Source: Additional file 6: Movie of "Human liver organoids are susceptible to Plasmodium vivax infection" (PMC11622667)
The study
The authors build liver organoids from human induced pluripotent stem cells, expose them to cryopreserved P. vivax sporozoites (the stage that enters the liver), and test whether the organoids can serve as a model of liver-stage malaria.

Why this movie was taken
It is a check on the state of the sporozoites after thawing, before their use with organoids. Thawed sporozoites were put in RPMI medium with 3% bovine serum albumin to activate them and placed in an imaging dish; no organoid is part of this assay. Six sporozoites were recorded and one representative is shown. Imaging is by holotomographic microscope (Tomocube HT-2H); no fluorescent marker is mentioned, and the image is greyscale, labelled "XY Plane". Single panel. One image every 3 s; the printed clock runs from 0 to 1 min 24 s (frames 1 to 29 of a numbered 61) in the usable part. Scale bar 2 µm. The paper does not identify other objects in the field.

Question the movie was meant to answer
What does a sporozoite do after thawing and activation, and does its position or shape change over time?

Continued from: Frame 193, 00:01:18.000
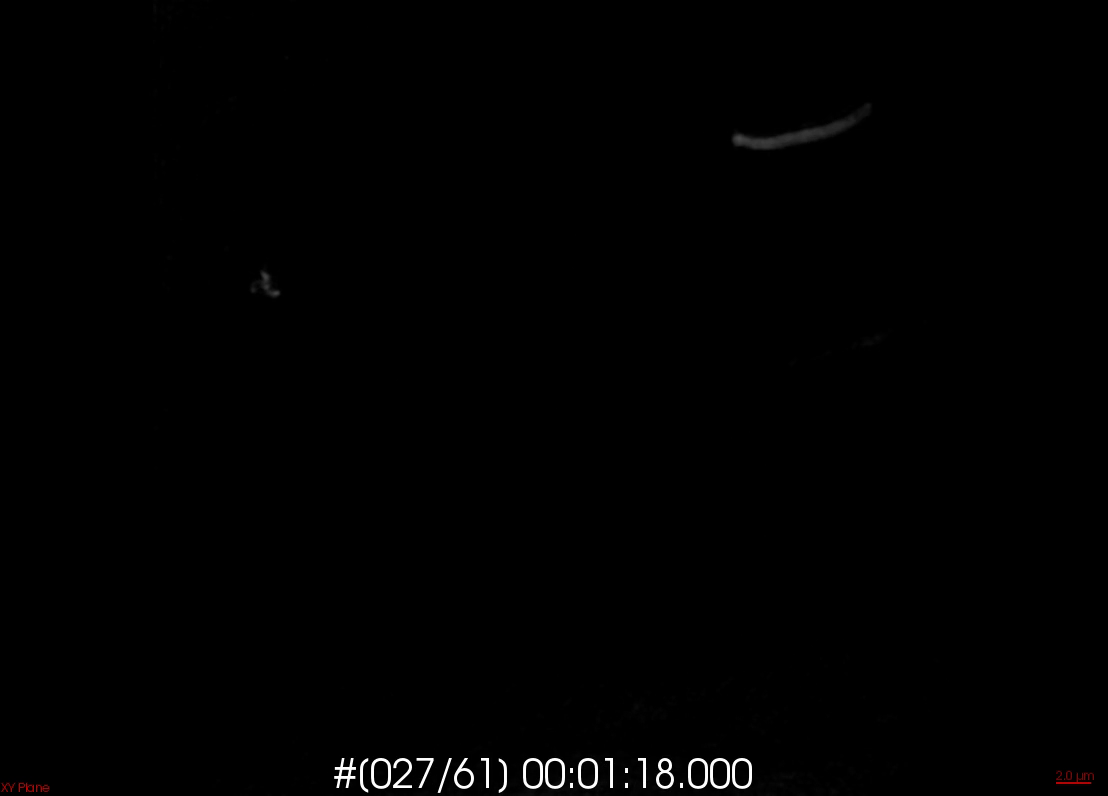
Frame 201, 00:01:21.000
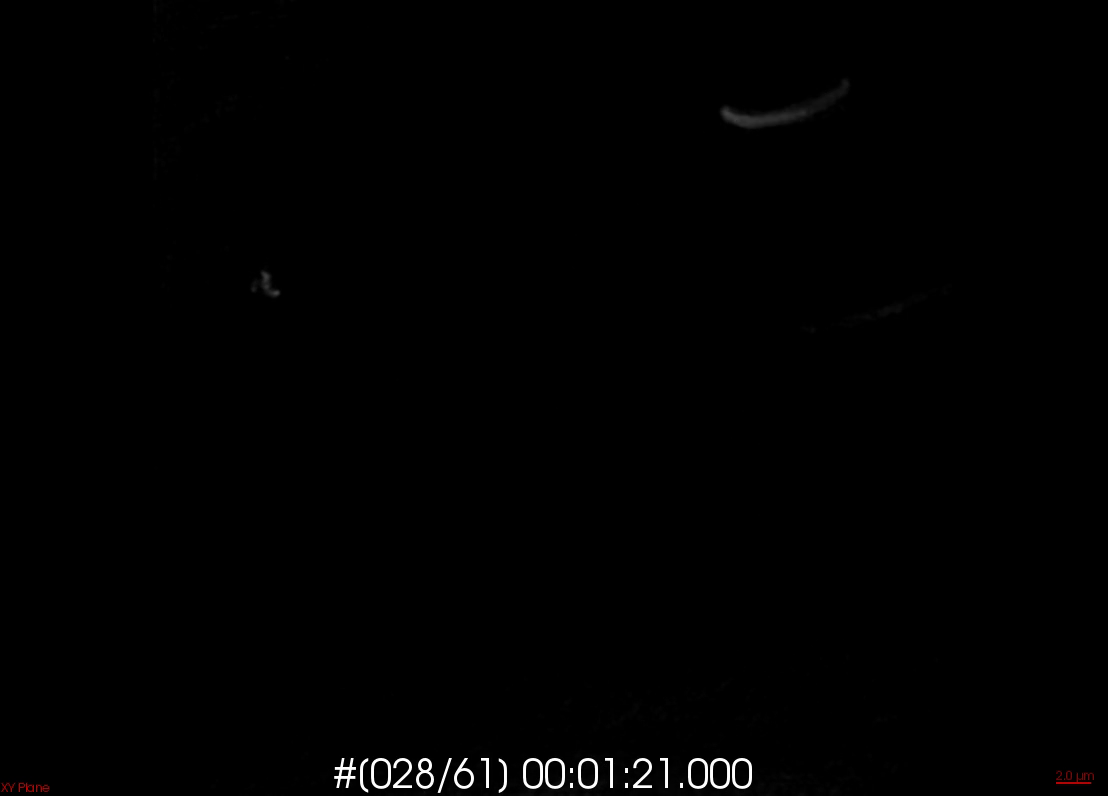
The sporozoite abandons its glide-like course and shifts mostly broadside, toward its concave side. Its middle moves about 1.2–1.5 µm and both tips about 1.7–1.9 µm, with almost no turn. Only about 0.6 µm of this lies along the body, toward the blunter, denser end. A motor pulling adhesins rearward drives a cell along its axis, so it does not readily explain this step.

The faint line moves sideways the same way by about 1.4 µm, also without turning, while the clump stays still. Shared flow is therefore the simplest cause of the slip. Lengthwise, however, the line moves in the opposite direction, so a uniform current is not the whole explanation.

The arc deepens and the span falls from nearly 8 to about 7 µm, because the tips move farther than the middle. Pellicle flexing or a slight roll would suffice. With the axial advance lost, the previous step looks less like the start of sustained gliding, and motility remains unproven.

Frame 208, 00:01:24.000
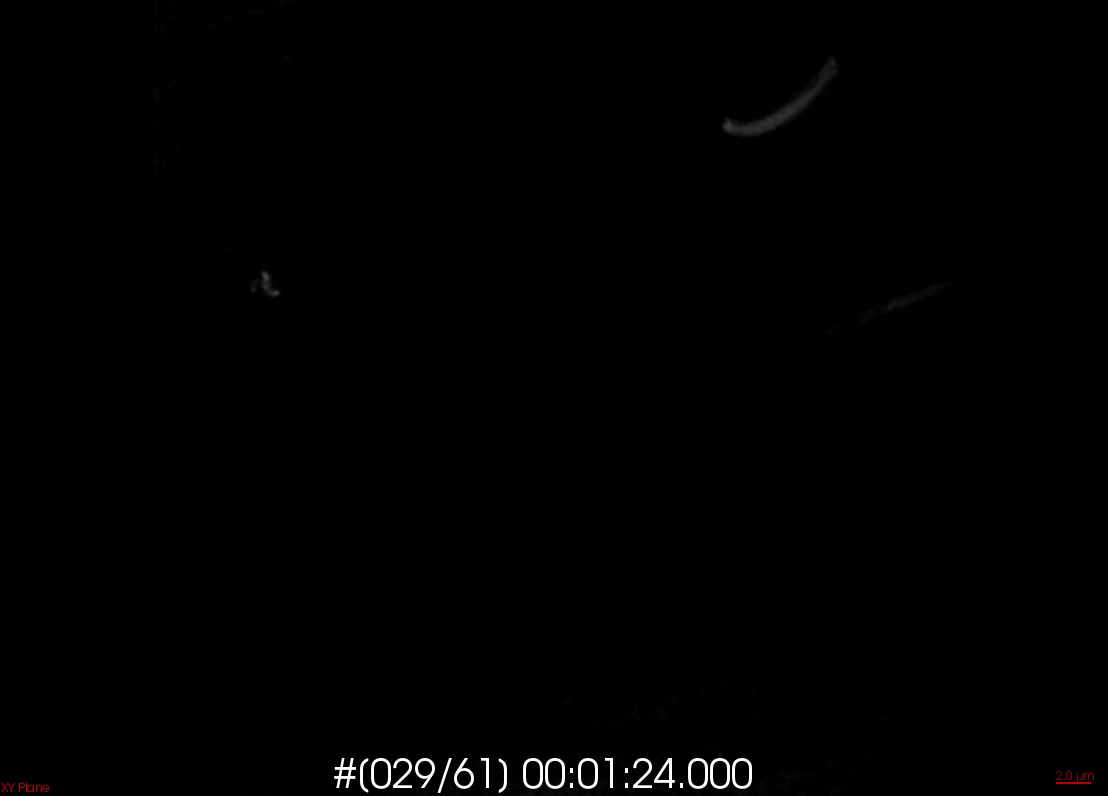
The sporozoite stops slipping and turns nearly on the spot. Its two ends move in opposite directions, the pointed tip by about 1.4 µm and the blunt end by 0.8 µm. The body rotates nearly 20° while its middle shifts only about 0.5 µm. A contact in the blunt half could act as the pivot, but free turning would look similar, and this is not gliding.

The faint line also loses its sideways drift, supporting shared flow as the cause of the previous slip. It now turns the same way by only about 5°, so flow would have to be uneven to explain both rotations.

The arc keeps its direction and its 7 µm span. The pointed half matches the rest more closely in contrast, probably because it has levelled into the plane.

Over 84 s this thawed cell stays slender and changes position and visible shape repeatedly, with brief glide-like advances but no sustained gliding. Intact form is compatible with survival, but showing active motility would need comparison with killed or actin-inhibited sporozoites.

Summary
A sporozoite is a crescent-shaped cell stiffened by microtubules beneath its pellicle. In other *Plasmodium* work, it glides when an actin-myosin motor pulls surface adhesins rearward, and albumin helps switch this on. This thawed cell stayed slender throughout. It shifted and turned from 0 to 18 s, moved with its hooked end leading from 18 to 27 s, and folded or tipped partly end-on between 33 and 57 s. It then reopened and advanced with its pointed end leading from 1:03 to 1:18, before slipping sideways and turning.

Comparing widely spaced frames changes my emphasis. The cell's middle travelled about 29 µm in 84 s, roughly 0.34 µm/s, and the faint line about 23 µm, while the clump stayed put. The cell, the line, a drifting clump (0.7–1.5 µm/s) and a speck (1–1.7 µm/s) all moved the same general way, within about 25° of one another. Most net travel is therefore probably shared flow, faster for some objects than others as in an uneven current. The cell ended about 8 µm from where the line's drift would have carried it.

Single steps say less than my notes implied. The sideways steps of cell and line barely correlate (r about 0.2, 28 steps). About its steady drift the cell strayed some 1 µm per 3 s and, when not folded, turned some 20°. By my estimate, heat alone would move an unattached rod this size about that much. The early turn, over 100° in 12 s in one direction, looks larger than that and needs flow or the cell's own movement.

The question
Position and visible shape both change, and that part is answered clearly. The cell lies far from its start by 0:21, 0:45, 1:06 and 1:24. It goes from a bent rod (0:00) to a tight crescent (0:39, 0:51–0:57), then a long arc (1:15–1:24). Whether the sporozoite drives these changes is not answered. *P. berghei* sporozoites in RPMI with albumin mostly circle, at a median 1.7 µm/s, while unattached ones float with the fluid [PMC6498664]. This cell made no circle, held no lasting contact and was slower, so it best fits floating. Its cleanest glide-like step (1:15–1:18) was matched by the line. Tilt explains much of the shortening, so true flexing is possible but unproven. Overall the answer is partial: an intact, mobile body is shown, but not viability, sustained gliding or activation by albumin. One cell, without killed or untreated controls, cannot settle these. Just after the noted part the cell shortens to under 5 µm (1:27) and lengthens again (1:33), as before, then reaches the field edge.

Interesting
First, the curve sometimes reverses at one end only (0:21–0:24, 1:12–1:15). A flat, rigid crescent cannot do this by rolling, so the pellicle may flex or the body may be twisted. I am moderately sure of the shape change and unsure of its cause. Three-dimensional refractive-index reconstructions, with and without cytochalasin D, would separate these.

Second, the pointed end led for five intervals (1:03–1:18), after the hooked end had led earlier. This could reflect apical-first traction or chance orientation in flow. Confidence is low. An apical marker, with flow measured from tracer beads, would test it.

Third, the faint line is about 8–9 µm long when fully in view, close to the sporozoite's length, with a small dot or hook at one end, and it drifts, turns and bends. It could be a sporozoite that lost its dense contents during freezing, or merely a filament of debris. This is a guess. Surface CSP staining with a membrane-integrity dye would identify it and help show how many parasites survive thawing.

